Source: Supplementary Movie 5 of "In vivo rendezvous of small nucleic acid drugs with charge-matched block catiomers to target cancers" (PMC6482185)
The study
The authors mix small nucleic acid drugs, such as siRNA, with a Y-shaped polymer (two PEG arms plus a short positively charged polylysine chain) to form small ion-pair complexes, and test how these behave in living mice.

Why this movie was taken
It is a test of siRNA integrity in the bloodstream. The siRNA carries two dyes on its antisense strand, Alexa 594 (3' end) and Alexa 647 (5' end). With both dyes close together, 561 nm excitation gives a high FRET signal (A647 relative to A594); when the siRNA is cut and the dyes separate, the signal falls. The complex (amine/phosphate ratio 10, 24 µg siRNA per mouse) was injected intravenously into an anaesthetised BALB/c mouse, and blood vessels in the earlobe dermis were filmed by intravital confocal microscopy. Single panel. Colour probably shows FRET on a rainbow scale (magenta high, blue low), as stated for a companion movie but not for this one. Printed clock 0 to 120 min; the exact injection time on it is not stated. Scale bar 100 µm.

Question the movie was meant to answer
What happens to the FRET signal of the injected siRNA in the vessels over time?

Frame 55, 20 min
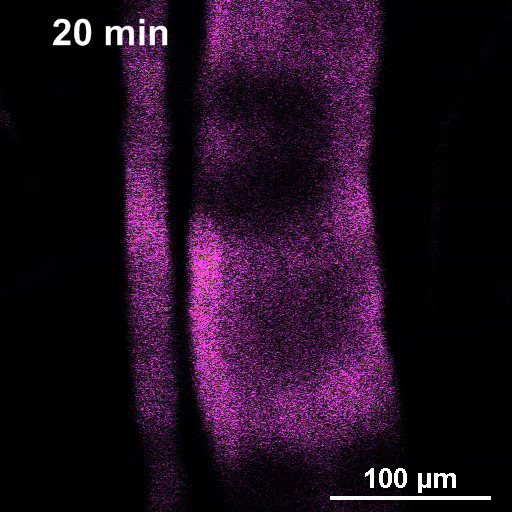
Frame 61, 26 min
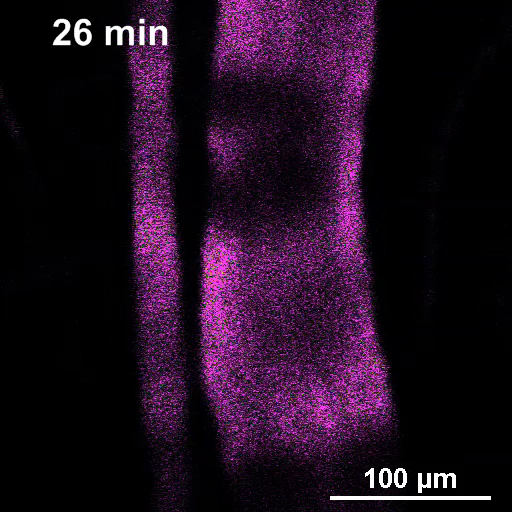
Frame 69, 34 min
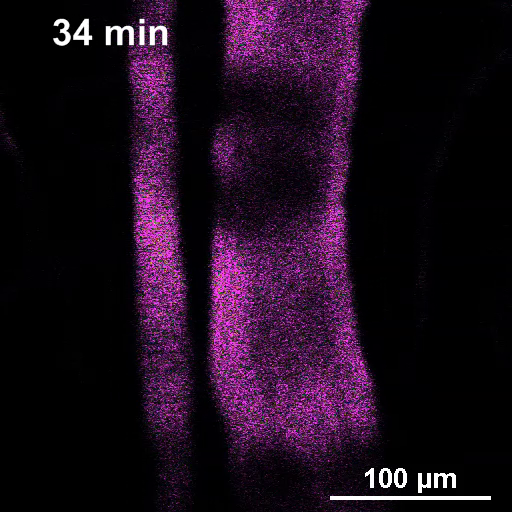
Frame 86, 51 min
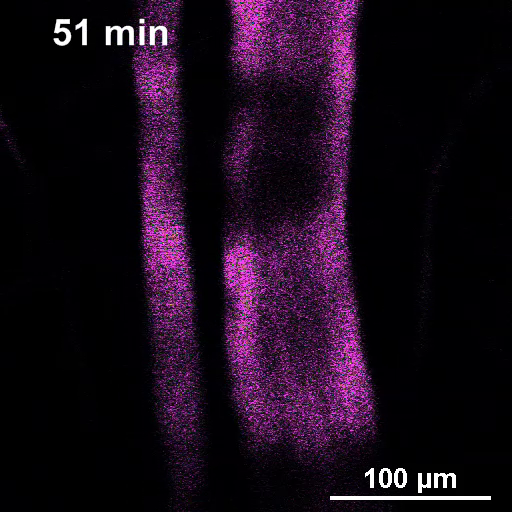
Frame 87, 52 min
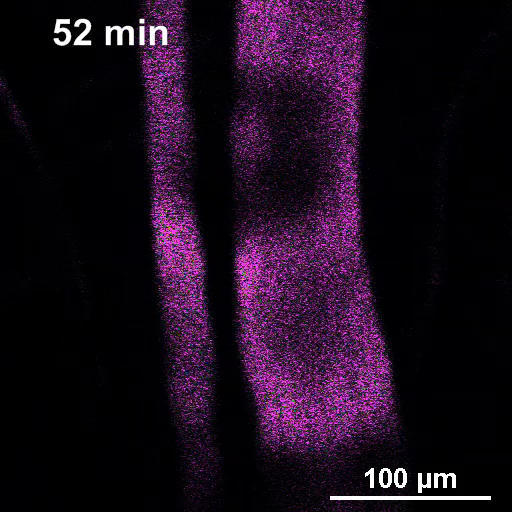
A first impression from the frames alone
The venule loses about half its width over about 75 min and then plateaus, while the arteriole partly reopens. Frames: the venule narrows from about 116 µm (20 min) to 54-57 µm (95-120 min). The arteriole constricts early (35 to 26 µm by 11 min), then slowly regains about 32 µm. The two calibres are therefore uncoupled: venous narrowing continues while the arteriole recovers. Knowledge: a thin-walled venule follows its filling and transmural pressure, and it has its own sympathetic tone. Inference: systemic filling falls under anaesthesia, venous tone rises slowly, local warming or cooling acts, or the complex or the injected volume has a vascular effect. The notes report similar narrowing in a companion mouse given the same complex, which makes pure focus slip less likely but leaves a carrier effect untested.

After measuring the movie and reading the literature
Ear vein halves in width during drug imaging
In both anaesthetised mice filmed for two hours after the same siRNA complex, an ear vein first widened a little for about 15 minutes and then shrank to about half its peak width, for a reason the movies cannot settle.

Uninjected and vehicle-injected mice were not filmed, so the cause of this change is untested. What is seen is firm. In the mouse ear a vein 113-116 um wide just after injection widens to 124-125 um at 15 min, then narrows to 56-62 um by about 105 min. The first reader missed the widening but read the fall, the plateau and the arteriole's partial recovery correctly: the arteriole goes from 38 to 26-27 um and back to about 32 um by 40 min.

The narrowing is not fading, since vein brightness is flat after 15 min, and not a large focus slip, since a thin capillary stays in place and sharp for two hours. Tissue on the left moves towards the shrinking vein and the gap between the vessels opens from 9 to 25 um. One sign points the other way: the right vein edge softens from 3 to 6 px, so a small change of focus or shape remains possible.

The course repeats in the only other two-hour record of a bright vein, Movie 4: 102 um, 116 um at 15 min, then 56-57 um, with a time constant of 29.1 min against 28.6 min here. That is 2 of 2 mice, both given the same complex. The arteriole story does not repeat. Early constriction is seen in 1 of 3 movies; Movie 4's arteriole stays at 27-31 um and Movie 2's is steady or slightly wider. Early vein widening is clear in 2 of 3 and only about 1-10 % in Movie 2.

The naked-siRNA mouse is the only hint about the carrier, and it conflicts with itself. Its lumen, later seen as a dark band, measures 65-74 um at 30-40 min against 102-119 um when bright, but the bright rims close in far less, and part of the drop appears as soon as the contrast reverses. It neither excludes nor supports a carrier effect strongly.

I favour slow venous filling or tone under isoflurane, warming or cooling and a coverslip, at about 55 %. A carrier effect or a change of vein shape is possible.

The paper plots fluorescence and FRET, not width. Fig. 3d shows the narrower vein without comment, and Fig. 2 and Supplementary Figs 5-7 add nothing on calibre. Its half-life appears unharmed. The nearest opened paper on this preparation, PMC3581585, gave no calibre time course in the passages found. What is left as new is a time course in two mice, useful mainly as a caution about fixed regions.

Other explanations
1. Carrier effect (complex or excess polymer): about 20 %. For: 2 of 2 clear cases received it. Against: possible narrowing in the naked mouse. In Movie 2 two polymer doses caused no narrowing by 15 min, but the fall starts only after 20 min, so this is no real test.
2. Vein flattening, rounding or partial collapse under the coverslip: about 15 %, may contribute. For: one plane, fixed compression, softening right edge. Against: the narrowing is nearly uniform along the vein. Depth is unknown.
3. Focus slip as main cause: about 5 %. A chord halving needs roughly a 50 um shift for a 120 um cylinder (geometry), against a 10 um optical slice stated for the matching circulation test, not explicitly for the FRET movie; capillary and arteriole stay.
4. Injection volume alone: about 3 %. Could add early widening; Movie 2 had three injections and widened by only about 1-10 %.
5. Dye loss or thresholding: under 2 %. Brightness flat in Movie 5; 30 % and 50 % edges agree in Movie 4.

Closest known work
PMC6482185 (source, opened): same data; calibre neither reported nor plotted.
Nearest in preparation: PMC3581585 (opened by keyword), mouse ear dermis intravital imaging under isoflurane with temperature control. Same tissue and anaesthetic; no calibre time course in the passages found.
Nearest in measurement: PMC12008615 (opened by keyword), abdominal skin vessel diameter under isoflurane with drug-induced dilation; different site and vessel class.
Nearest in possible cause: PMC5942358 (opened by keyword), local cooling lowers mouse paw skin blood flow under anaesthesia; flow, not vein width.
PMC11568297 (abstract only): isoflurane dilates cortical arterioles.
Left as new: only the time course (slow halving of a dermal ear vein, tau about 29 min) in 2 mice. Nine searches of open-access titles and abstracts found no match, which is weak evidence of absence.

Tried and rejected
- Large focus drift, scale change, dye fading: rejected.
- Movie 3 as a clean negative control (rims 105-111 um apart), then as a repeat (dark lumen 65-80 um): neither is safe; ambiguous.
- Early arteriole constriction as a general response: against, 1 of 3 movies.
- Strong early widening as general: weak in Movie 2.
- My Movie 5 baseline of 83 um in a check is a segmentation error while the vein was filling, so that normalised curve is mis-scaled; later absolute widths agree with a check.
- Shadow positions from frame 88 on in a check are invalid (the gap enters the search box).
- Movie 4 arteriole at 30 % merged with its neighbour (values over 200 um); only the 50 % edges are used.
- Tumour movies as controls: unusable.
- Narrowing as a flaw in the published half-life: not supported.

